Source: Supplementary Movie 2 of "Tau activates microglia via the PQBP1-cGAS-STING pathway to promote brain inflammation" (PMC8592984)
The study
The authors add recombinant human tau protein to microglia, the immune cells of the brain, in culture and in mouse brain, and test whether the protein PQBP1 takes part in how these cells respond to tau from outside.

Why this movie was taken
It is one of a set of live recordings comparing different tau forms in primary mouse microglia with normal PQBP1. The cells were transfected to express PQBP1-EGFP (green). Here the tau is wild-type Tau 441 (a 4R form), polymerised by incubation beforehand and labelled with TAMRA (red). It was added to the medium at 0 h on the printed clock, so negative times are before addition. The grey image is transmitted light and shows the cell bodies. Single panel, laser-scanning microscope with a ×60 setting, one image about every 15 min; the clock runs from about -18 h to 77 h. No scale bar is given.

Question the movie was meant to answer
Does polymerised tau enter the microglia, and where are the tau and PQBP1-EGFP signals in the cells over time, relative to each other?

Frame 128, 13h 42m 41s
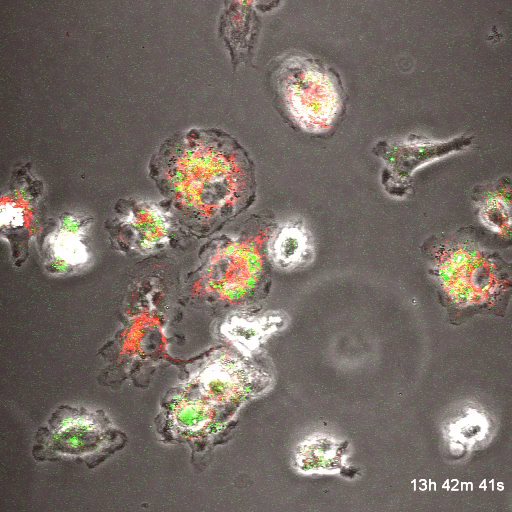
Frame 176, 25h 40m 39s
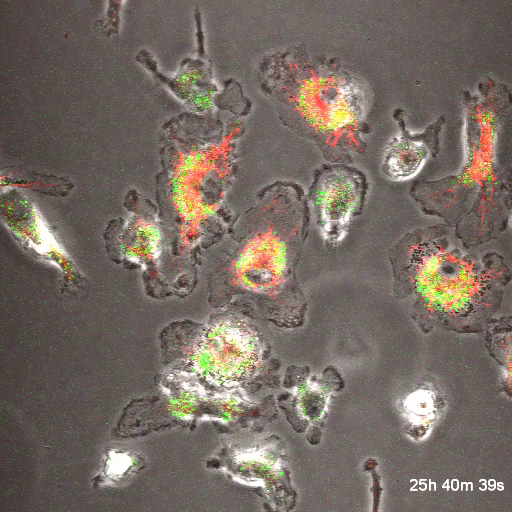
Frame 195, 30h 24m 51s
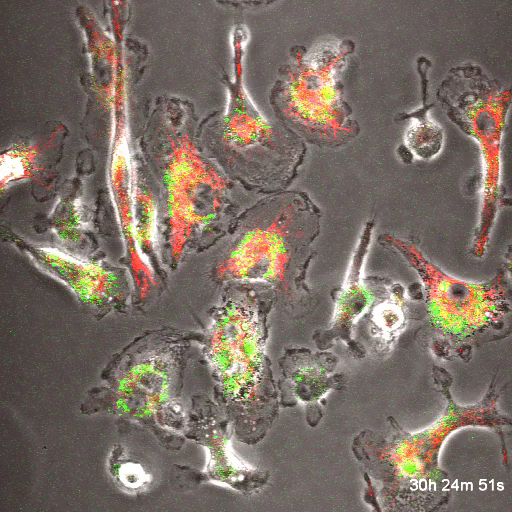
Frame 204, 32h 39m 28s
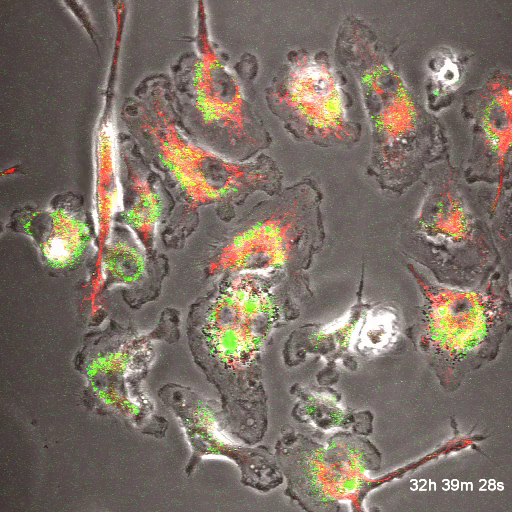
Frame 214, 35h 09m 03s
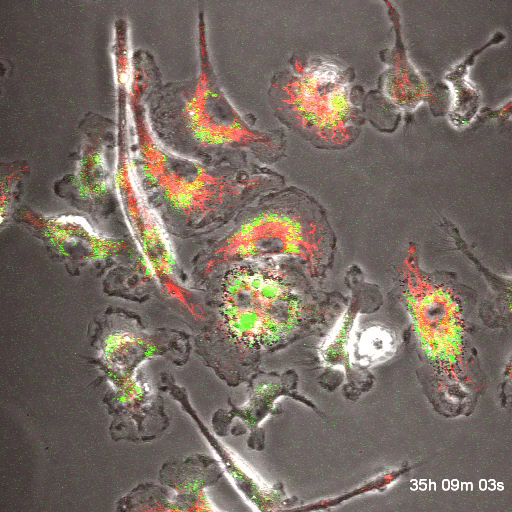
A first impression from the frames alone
A rounded neighbour seems to disappear into a tau-loaded microglia, which then carries a phase-bright bulk to the end. Seen: from about 0.25 to 6.5 h this cell carries a separate, phase-bright round cell on its edge (frames 74, 77, 88, 98, 99). By 9.2 h (frame 110) only one oval bright outline is left. When the cell spreads, from about 20 h, a pale bulk lies beside its nucleus. It is still there at 77 h, after crossing the nucleus near 70 h. The notes treat the bulk as a vacuole or an overlying cell and do not connect it to the lost neighbour. Inference: one microglia may have engulfed another, or fused with it, and kept the remains for nearly three days, as in cell-in-cell uptake. Established: microglia phagocytose dying cells and macrophages can fuse. Alternatives are that the rider crawled off between sampled frames, or sits on top of the cell.

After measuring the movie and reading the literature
Microglia may have swallowed neighbour; lump looks separate
In one microglia, a round cell stuck to its edge disappears from view about 11 to 13 hours after tau is added and a compact green-and-red ball is then seen inside to the end, but the pale lump noticed by the first reader was probably a different body already attached near time zero, and no test here proves swallowing.

The tests that would prove engulfment (z-stack, membrane, DNA and lysosome labels) cannot be run on this file. What follows is one host cell in one movie; 0 of 2 other movies showed a repeat in sampled frames.

The first reader proposed that a round cell attached to a tau-loaded microglia was engulfed, and that a pale bulk carried for three days was what remained. The disappearance holds up. The link to the bulk probably does not.

The round rider stays on the host's edge for hours. It is not gone at 9 h, as the stills suggested. A bright lobe shows again at frames 111-114 and a ring cell stands beside a pale body at frame 118, about 11.2 h. From frame 120 no separate rider is seen. At frames 122-125 a bright zone with a coloured core lies inside the host outline. No frame shows an exit; a passing cell touches the group at frames 114-119 but leaves as one spread cell. By frame 154 a sharp rimmed red-and-green ball lies in the same part of the cell and stays to the end.

The pale bulk is another matter. A pale lobe is on the same host from about frame 74, together with the rider, and recurs until it becomes the bulk. Where unsaturated, lobe and bulk are mostly close to background, whereas the rider's core was often green and later red. Three bodies sat here around tau addition, and a pale detached-looking one lies beside the host at frame 73. The bulk is likely that body, or a bleb; this is inference.

Several results go against engulfment or against the ball as its product. No cup was seen and no footprint step measured. At frame 118 the ring could be the rounded host. The ball is far brighter than the rider's core was, and its track dips at frames 134 and 150. In movie 3 a green ball forms in a cell no neighbour entered. I put internalisation near 55%, and internalisation with a rider-derived ball near 30%. The ball's drift toward green is shared by control regions, so it is not evidence of digestion.

The paper does not report the event; Fig. 2 shows other cells. Microglia eating microglial remains is already published (PMC11524473, read in part; PMC9592609, abstract). This is at most one new case of a known behaviour. Any role of tau or PQBP1 is untested.

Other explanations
Fates of the rider (with internalisation 55%):
1. Lies above or below the host without being taken in, about 25%. For: one plane, overlying pale shapes, no cup seen. Against: no separate ring outline in the well-spread host at frames 154-186 apart from the bulk.
2. Cell fusion, about 10%. For: one outline afterwards. Against: only one clear nucleus-like dark area in the spread host; not excluded without a DNA dye.
3. Left or was carried off, about 10%. For: a passing cell touches or nearly touches the group at frames 114 and 117-119. Against: it leaves by frame 120 as one spread cell with no ring cell attached.
Separate questions:
4. The bulk is the rider (first reader), about 20-25%. For: the lobe's continuity is read from changing shapes; bulk centre red is slightly above background. Against: rider and lobe coexist before the loss, and the bulk has little of the rider's green where unsaturated.
5. The ball is the host's own inclusion, about 45% even if the rider was internalised. For: movie 3 frames 41-43; ball much brighter than the rider. Against: it follows the core seen where the rider was last seen.

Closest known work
Nearest opened: PMC11524473 (passages read). Developmental zebrafish microglia round up, burst, and their debris is cannibalised by other microglia, seen in time-lapse. Same: microglial material taken up by microglia. Differs: zebrafish brain, necroptotic debris, no tau.
PMC9592609 (abstract only): mouse microglia can phagocytose microglial debris in vitro, while astrocytes do most of it in vivo. Same: kind of event in culture. Differs: debris, not a whole attached cell followed live.
PMC6161320 (abstract only): primary microglia engulf living neurons with tau inclusions. Differs: prey is a neuron.
PMC9035892 (abstract only): macrophage fusion into giant cells, the fusion rival.
Left as new, if real: one whole attached cell lost into a tau-loaded microglia, and a two-colour ball that stays visible for about 60 h.

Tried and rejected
Yellow-to-green shift as selective tau loss in the ball: ball R/G falls from 1.02 (frames 160-179) to 0.75 (300-339), but control green regions fall from 1.07 to 0.84, and red was 44-67% saturated early, so it is mostly global. Footprint jump as proof of fusion or engulfment: none found, and segmentation fails at the key frames. Late bulk colour (frames 230 onward): not used, 29-90% of pixels saturated and the rest mixed with host signal. Clump cell as a second event: unreadable. Movie 3 ball as a repeat of engulfment: rejected, no neighbour entered, and it counts against the ball as proof.

